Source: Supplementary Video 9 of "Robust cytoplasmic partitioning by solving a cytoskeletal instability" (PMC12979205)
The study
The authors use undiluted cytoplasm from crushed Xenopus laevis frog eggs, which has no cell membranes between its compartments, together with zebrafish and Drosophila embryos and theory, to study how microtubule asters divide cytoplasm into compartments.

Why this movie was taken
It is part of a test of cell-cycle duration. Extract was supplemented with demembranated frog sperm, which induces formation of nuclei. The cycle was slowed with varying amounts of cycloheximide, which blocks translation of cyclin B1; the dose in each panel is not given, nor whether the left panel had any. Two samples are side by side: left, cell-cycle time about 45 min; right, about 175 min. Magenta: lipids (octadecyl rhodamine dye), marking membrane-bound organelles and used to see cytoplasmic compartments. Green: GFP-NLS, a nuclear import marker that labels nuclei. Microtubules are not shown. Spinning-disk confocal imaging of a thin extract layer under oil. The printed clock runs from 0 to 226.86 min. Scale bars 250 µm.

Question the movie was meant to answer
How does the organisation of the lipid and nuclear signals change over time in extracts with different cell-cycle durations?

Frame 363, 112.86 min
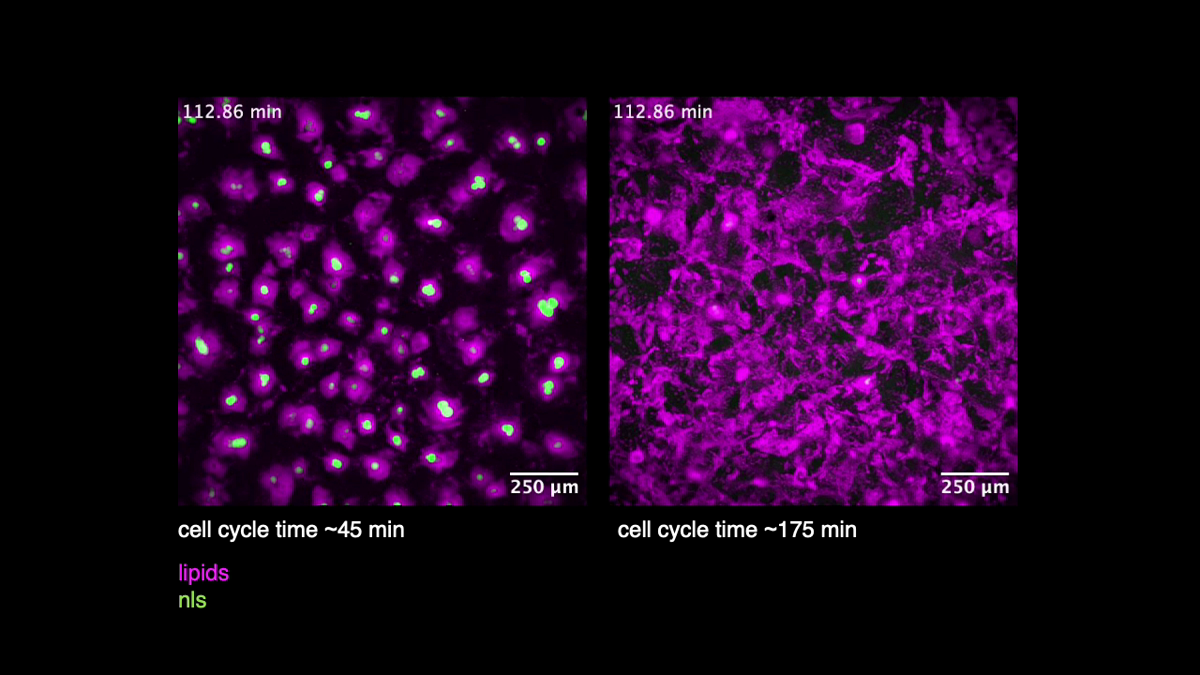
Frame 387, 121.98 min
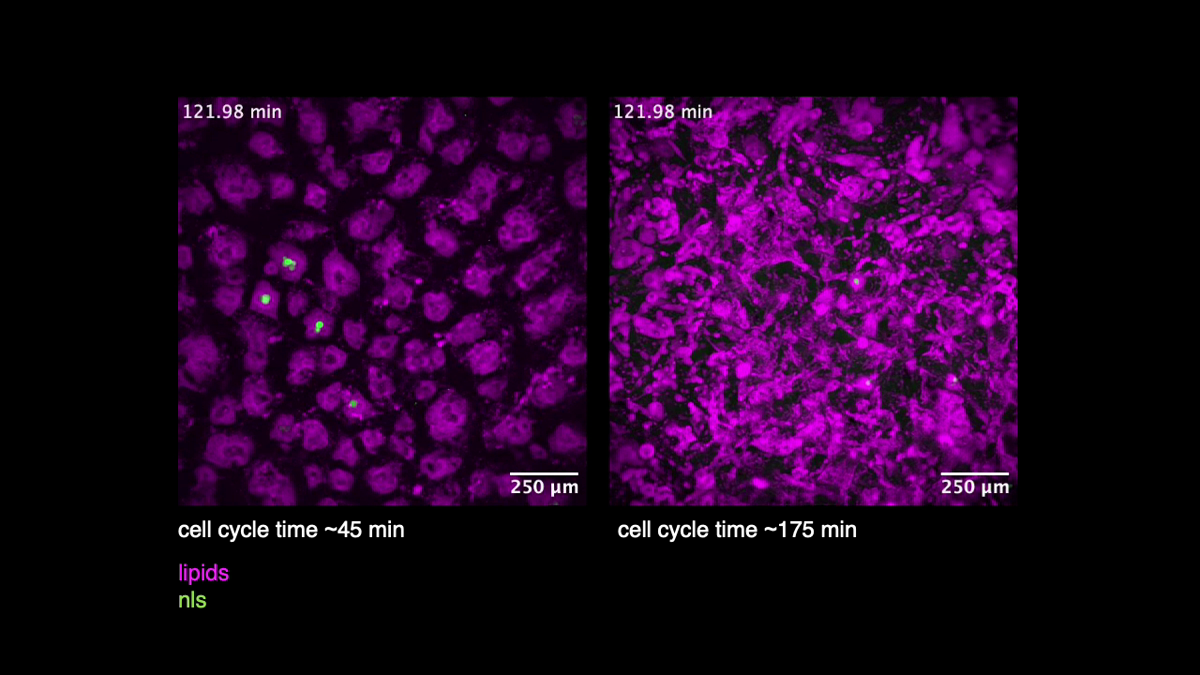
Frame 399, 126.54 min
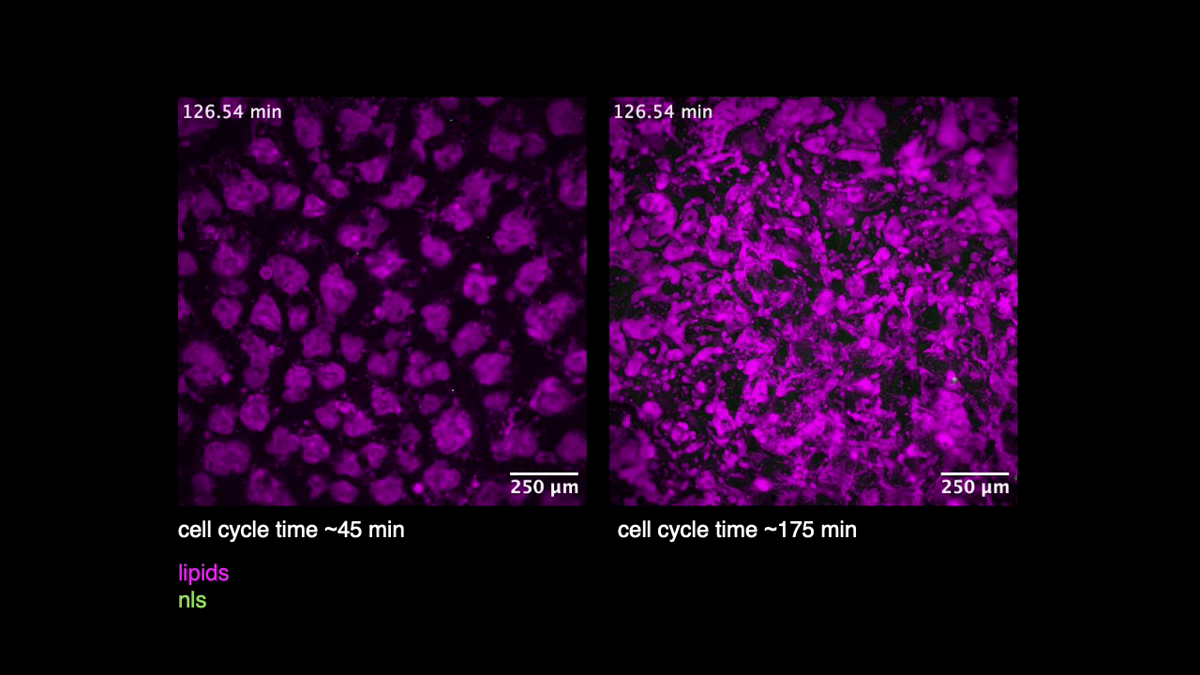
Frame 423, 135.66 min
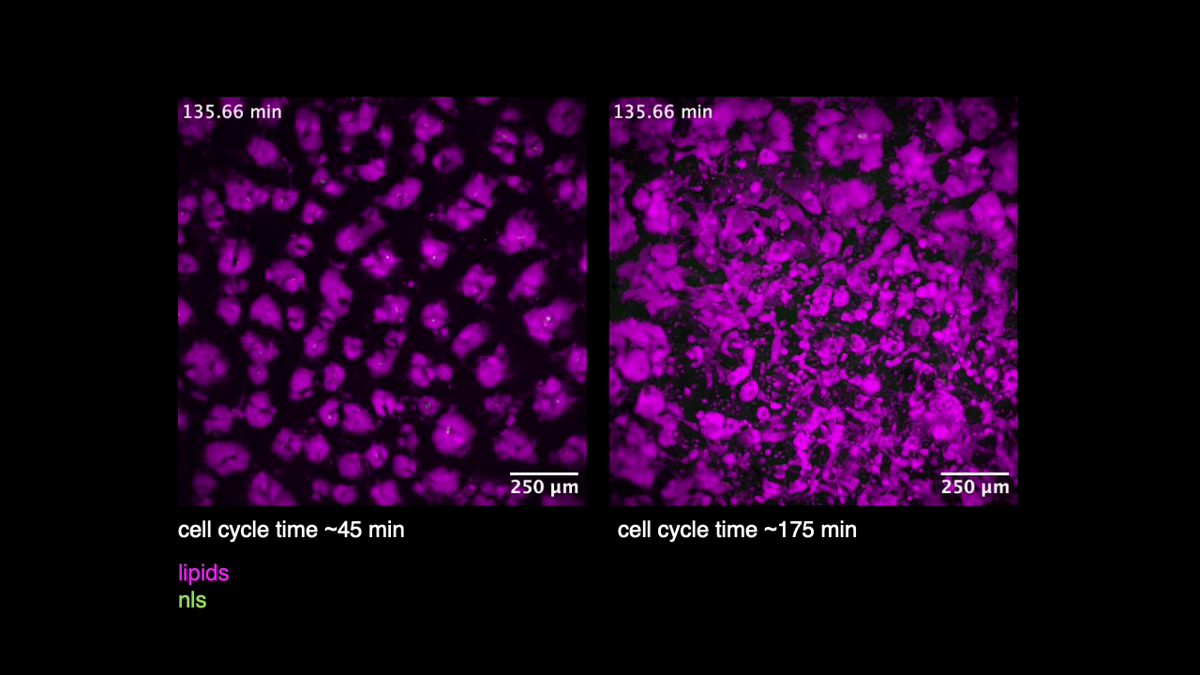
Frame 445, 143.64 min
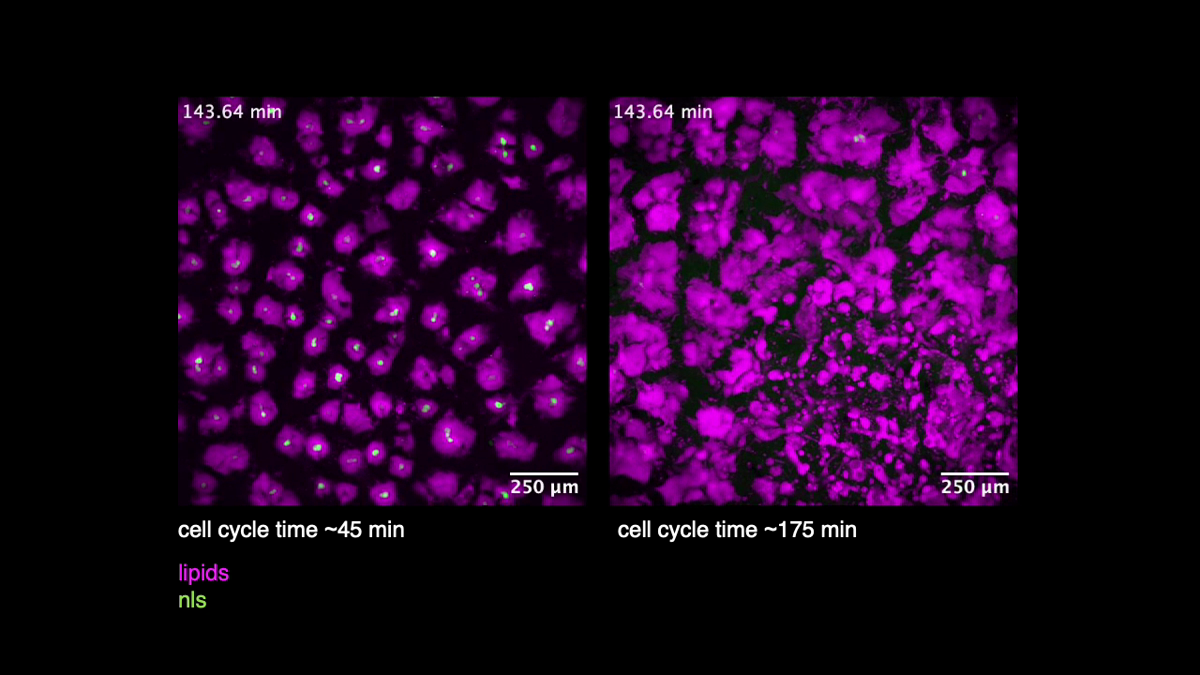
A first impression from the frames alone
A mitosis-like passage turns a disordered membrane network into separated compartments. The irregular network that persisted for about 90 min becomes beads, rings and worms, then separate patches with cleared borders across most of the field by 155-163 min. Order is regained without the old foci being visible beforehand. In the fast extract, by contrast, mitosis largely preserves existing compartment positions. Inference: disassembling interphase microtubules erases tangled aster interactions, and surviving or newly formed centres re-partition the cytoplasm. One system thus shows mitosis both keeping and resetting spatial memory.

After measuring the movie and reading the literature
Slowed frog extract becomes ordered after mitosis
In one sample of slowed frog-egg cytoplasm, a tangled membrane network broke up as a wave of mitosis passed and re-formed as separate cell-sized compartments, whose positions showed at most a weak relation to the tangle before.

What could not be tested comes first. Microtubules and centrosomes are not shown, mitosis was not blocked in a matched sample, and there is one slow sample with one mitosis. Any cause is inference.

The event is real. In the slow panel, discrete membrane foci spread and fuse over the first hour into a connected tangle (largest object up to 66% of lipid area at 76-95 min). Between about 108 and 150 min the tangle breaks into beads, rings and worms, and by 155 min the field holds patches of about 117 µm with cleared lanes. Lipid signal and saturation stay flat, so this is not a display effect. The lanes fade again by 227 min.

It is a mitosis. In 3 of 3 readable quadrants nuclear GFP is lost and regained in the same order as the membranes break up: top-right corner first, lower interior about 25 min later, local fronts 31-39 µm/min. Published mitotic waves run at about 20 to 65 µm/min.

The reader's contrast is only partly supported. By whole-map correlation with drift allowed, the fast panel carries its layout through 5 of 5 mitoses (0.29-0.72, chance maxima near 0.2) and the slow panel through 0 of 1 (0.14, chance 0.16). But a blockwise test gives the slow mitosis and the fast second mitosis the same share of significant blocks (25%), smaller-window tests hint at weak retention in the slow panel, and the foci test also fails in 2 of 4 fast mitoses. The slow map was already decaying in interphase (0.32 from 51 to 104 min), and a weak echo of the 56-72 min layout (r = 0.20; controls to 0.13) leaves room for hidden surviving centres.

Much of the apparent repair may be the normal first-cycle sequence, delayed. The fast panel and Video 2 go from foci and strands to compact compartments at their first mitosis, and Afanzar et al. report extract becoming compartmented throughout on leaving the first mitosis. Against this, arrested extract in Video 5 forms compartments without mitosis and stays compartmented to 112 min, so the tangle is not simply what the paper calls invasion; its cause is unknown.

The source paper plots compartment area against cycle length (Fig. 2g); nothing I looked at describes the collapse or recovery. This is an unreported example of a known kind. Left as new, on one sample, is the collapse before it and the poor inheritance of position. The decisive test is tubulin and centrosome labels in replicate slow samples with and without Cdk1 inhibition.

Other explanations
1. Ordinary first-cycle effect (accounts for most of the ordering: about 60%; overlaps with the best explanation). For: the fast panel's dark area goes from about 0.25 to 0.55 across its first mitosis; Video 2 is similar; Afanzar et al. describe it in words. Against: arrested extract in Video 5 makes compartments in the first interphase, and the slow panel first had discrete foci and then lost them.
2. Hidden centres persisted and seeded some patches (about 25%). For: the 56-72 min map correlates with 155-163 min at r = 0.20 (p below 0.001 corrected for choice of time), and foci at 51 min lie deeper in later patches (12.2 against 8.5 µm, p < 0.001; 51% in patches against 43%, p = 0.03). Against: unrelated panel pairs reach 0.13; blockwise test at chance (0.38 against 0.36); nuclei at 51 min show nothing. Centrosomes unseen. This is the first reader's own refutation condition and it is not excluded.
3. Recovery by time alone (about 5%). Against: the change follows nuclear loss by region, not a common clock.
4. Focus, drift, bleaching, display or splicing (about 2%). Against: steady mean signal, continuous change, fast panel unaffected. A change of focal height of the membranes is not excluded.
5. Apoptosis or extract death (about 2%). Against: nuclei return and grow for more than 60 min.

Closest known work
PMC7755385 (Afanzar 2020; opened by keyword): nearest. In cycling egg extract the first interphase is organised only around sperm or centrosomes; on leaving the first mitosis the whole well self-organises into cell-like compartments. Mitotic waves travel at 54 ± 13 µm/min, sometimes from edges. Same: partial order, mitotic wave, well-wide compartments at exit. Left as new: a cycloheximide-lengthened interphase in which early membrane foci collapse into a tangle before that step, seen with a membrane label, and a before/after position comparison (1 sample).
PMC7314552 (Nolet 2020; opened by keyword): mitotic waves seen as nuclei vanishing, about 20 µm/min, boundary pacemakers in wider tubes. Same wave; not about membrane recovery.
PMC12516129 (2025; opened by keyword): summarises Cheng & Ferrell 2019, in which homogenised interphase extract self-organises into compartments without centrosomes and through many mitoses; so patches without visible nuclei are expected. Cheng & Ferrell itself was not found or opened.
PMC12979205: source paper (opened).
PMC12916326 and PMC13640693 (abstracts only): interphase stiffening by microtubules and local fluidisation of cytoplasm; related mechanics, not this event.

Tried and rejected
MEASURES AGAINST THE KEEP-VERSUS-ERASE CONTRAST
- Blockwise test, ±118 µm: slow 104-163 min 0.40 against 0.37, 25% of blocks below 0.05; fast second mitosis 0.50 against 0.42, also 25%. The other three fast mitoses tested at 58-100%. So the slow mitosis is not separated from the fast second one.
- Blockwise test, ±51 µm: slow z = 3.0 (104-163) and 4.3 (112-155), higher than the fast second mitosis (2.3-2.9), whose drift exceeds that window. Weak local retention in the slow panel is therefore possible; whole-map p was also 0.017-0.027 in the small window.
- Old foci inside new patches: slow 43% against 43%; but the fast panel is also at chance for foci in 2 of 4 mitoses tested (not drift-corrected), so this null is weak evidence.
- At zero shift the fast panel's second and third mitoses also look lost (r 0.00 and 0.09); they are recovered only by allowing 73-99 µm of drift.
- The blockwise test is blunt: it gave only 25% of blocks for 51-104 min in the slow panel, where whole-map r is 0.32.
OTHER
- Hidden memory of the 50-70 min layout: r = 0.20; downgraded (controls to 0.13, blockwise at chance), left open.
- Nuclei as seeds: only 8-10 spots before mitosis, too few to test.
- Watershed patch number and size do not separate tangle from patches.
- Checks returned nothing usable.

